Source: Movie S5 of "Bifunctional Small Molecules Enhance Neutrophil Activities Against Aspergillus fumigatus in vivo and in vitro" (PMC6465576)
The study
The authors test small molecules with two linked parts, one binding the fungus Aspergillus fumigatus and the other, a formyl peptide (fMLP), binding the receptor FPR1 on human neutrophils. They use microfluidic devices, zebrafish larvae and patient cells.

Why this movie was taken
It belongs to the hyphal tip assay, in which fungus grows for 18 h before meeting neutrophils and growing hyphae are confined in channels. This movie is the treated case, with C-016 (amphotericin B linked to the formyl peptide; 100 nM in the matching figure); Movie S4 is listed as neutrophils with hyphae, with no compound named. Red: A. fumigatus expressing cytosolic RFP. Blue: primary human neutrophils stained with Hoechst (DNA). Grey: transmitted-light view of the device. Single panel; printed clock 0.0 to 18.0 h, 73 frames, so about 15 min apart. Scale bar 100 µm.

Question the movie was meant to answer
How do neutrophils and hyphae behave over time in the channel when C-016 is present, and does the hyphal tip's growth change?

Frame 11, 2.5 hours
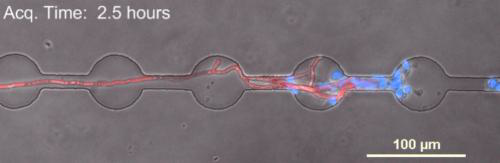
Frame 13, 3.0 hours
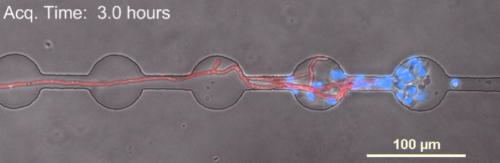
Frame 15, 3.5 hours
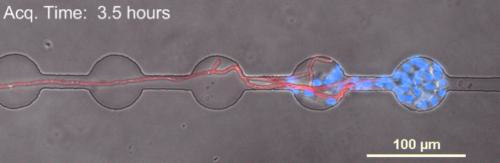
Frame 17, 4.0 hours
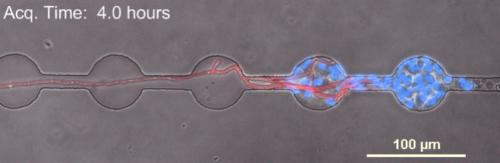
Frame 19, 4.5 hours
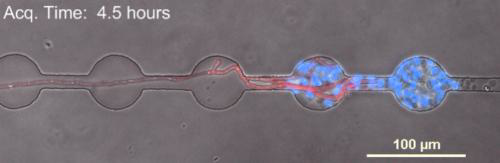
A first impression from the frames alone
The older hypha empties evenly while the attacked front keeps its cytoplasm. Cytosolic RFP falls from about 3 h to background by about 6 h along roughly 200 µm. The loss stops at a sharp edge that stays in place until 18 h. The segment under heavy neutrophil attack keeps its RFP, while the stretch with no visible neutrophil until 6.5 h loses it. This reverses the simple expectation that neutrophils drain what they touch and septal plugs save the rear. A septum closing at the branch could have saved the front from leak, vacuolation or death farther back, including out of view. C-016's amphotericin B could act most where membrane is old and exposed. Cytoplasm moving forward before closure is another option. The even loss and fixed edge are visible; the septum and the cause are inferred.

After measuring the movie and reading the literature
Old hypha drains while the swarmed front persists
In the one treated channel filmed, a stretch of fungal filament with no neutrophil visible beside it suddenly shifted and then lost its red protein over about three hours, while the part being swarmed beyond a sharp fixed boundary kept its colour; a plugged cross-wall at that boundary is likely but was not stained.

What is missing comes first. No septum stain, death dye, drug-only movie or view of the colony behind exists here, and there is one treated channel with one main hypha. The septum, the breach and the cause are therefore untested.

What is seen is clear. The older hypha fades from about 32-51 units at 2.75-3.0 h to near background by 5.75 h along some 200 µm, reaching half-loss at 3.4-4.0 h everywhere. A boundary at the branch base stays put to within 1-2 px until 18 h. Ahead of it, mean red is 46.2 at 2.25 h and 47.4 at 18 h, so bleaching and scaling fail as explanations. Visible red area there does shrink by a third as nuclei cover it, so some hidden front loss remains possible.

The first reader missed the start. Between 2.25 and 2.5 h, red vanishes from about 50 µm behind the boundary and is mostly back one frame later. A bent piece straightens by about 3 µm while walls and front stay still. That interval has the largest change of 69 in both rear bands, though later ones with neutrophils passing come close. Grains appear just before. Sudden loss of integrity, confined by a plugged septum, fits best, at about 0.75. Against it, no thinning was measurable, one stretch barely moved and cytoplasm partly returned. A branch ahead of the boundary grew until about 3.5 h.

No neutrophil is visible in the rear in 26 of 26 frames to 6.25 h. Unseen neutrophils behind, swarm products, the drug part or chance damage all remain. The drug is itself unsettled: the supplement lists C-016, while Figure 4A prints this field as C-014. The paper's antifungal-alone arms with neutrophils barely slowed tips.

The untreated movie lacks the pattern (0 of 1). Its rear/front ratio halves but recovers. The other three movies use another device.

The source paper measures tip velocity; the passages read do not mention the loss. Its figure ends at 3 h, though the dark gap is visible there. The nearest paper, PMC12884456, shows compartment lysis bounded by septa under both drugs; PMC5519613 shows fronts surviving injury behind them. Only the arrangement under neutrophil attack is new, in one hypha: a new case of a known kind.

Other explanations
1. Slow leak or vacuolation only, with an unrelated shift of the hypha at 2.5 h. For: grains at 2.0-2.25 h, near-even fading, cytoplasm back at 2.75 h. Against: displacement, unbending and the edge appear together, on one side only. About 0.15.
2. Mechanical pull, or cytoplasm drawn forward. Against: the front does not brighten at 2.5 h and cytoplasm moves away from the edge. About 0.05.
3. Bleaching, focus or scaling. Against: front mean red is 46-47 throughout. Less than 0.02.
Triggers, given sudden loss, none tested: (a) neutrophils behind and out of view, or soluble products of the swarm; none is visible in the rear in 26 of 26 frames to 6.25 h, but the colony is not shown. (b) Drug part: the supplement lists Movie S5 as C-016, amphotericin; Figure 4A prints the same field as C-014 [10 nM], caspofungin. Either drug can lyse hyphae, but the paper's drug-plus-neutrophil controls barely slowed tips at these doses, which speaks against strong direct drug action. (c) Spontaneous or handling damage. I do not rank these.

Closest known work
Nearest: PMC12884456 (opened, passages), live imaging of A. fumigatus hyphae in caspofungin or AmBisome. Same: lysis of apical, subapical and basal compartments; a lysed basal compartment bounded by a branch septum; refilling after lysis; in one AmBisome hypha, cytosolic signal extinguished within 2 h. Differs: no neutrophils in the passages read.
PMC5519613 (opened, passages): in A. niger 58% of wild-type against 17% of hexA hyphae kept growing after the 2nd compartment was cut. Same: front survives loss behind it. Differs: laser injury.
PMC5261818 (opened, passages): same laboratory and similar device; loss of cytoplasmic fluorescence is scored as neutrophil killing, faster in thin branched hyphae. Here the thicker, untouched rear is lost.
PMC5960683 (opened, passages): H2O2-damaged and intact segments side by side across septa; granulocytes cause fading and rarely lysis.
PMC7138781, PMC5345055, PMC11069582: abstracts or openings only.
Left as new: only the arrangement, an untouched rear lost while a swarmed front keeps its colour, in one hypha.

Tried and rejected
Whole-frame phase correlation gave near-zero shifts although chambers visibly move in frames 1-3; wall-only alignment was used and those frames left out. Hyphal width: whole-pixel values only, no clear thinning. Travelling loss front: none found. Video_4 as a repeat: rejected, as its change is largely field-wide and the rear/front ratio recovers. A spike in frame change as proof of rupture: weakened, since later intervals reach 8.5. "Bursts" was dropped from the title because no breach is seen.

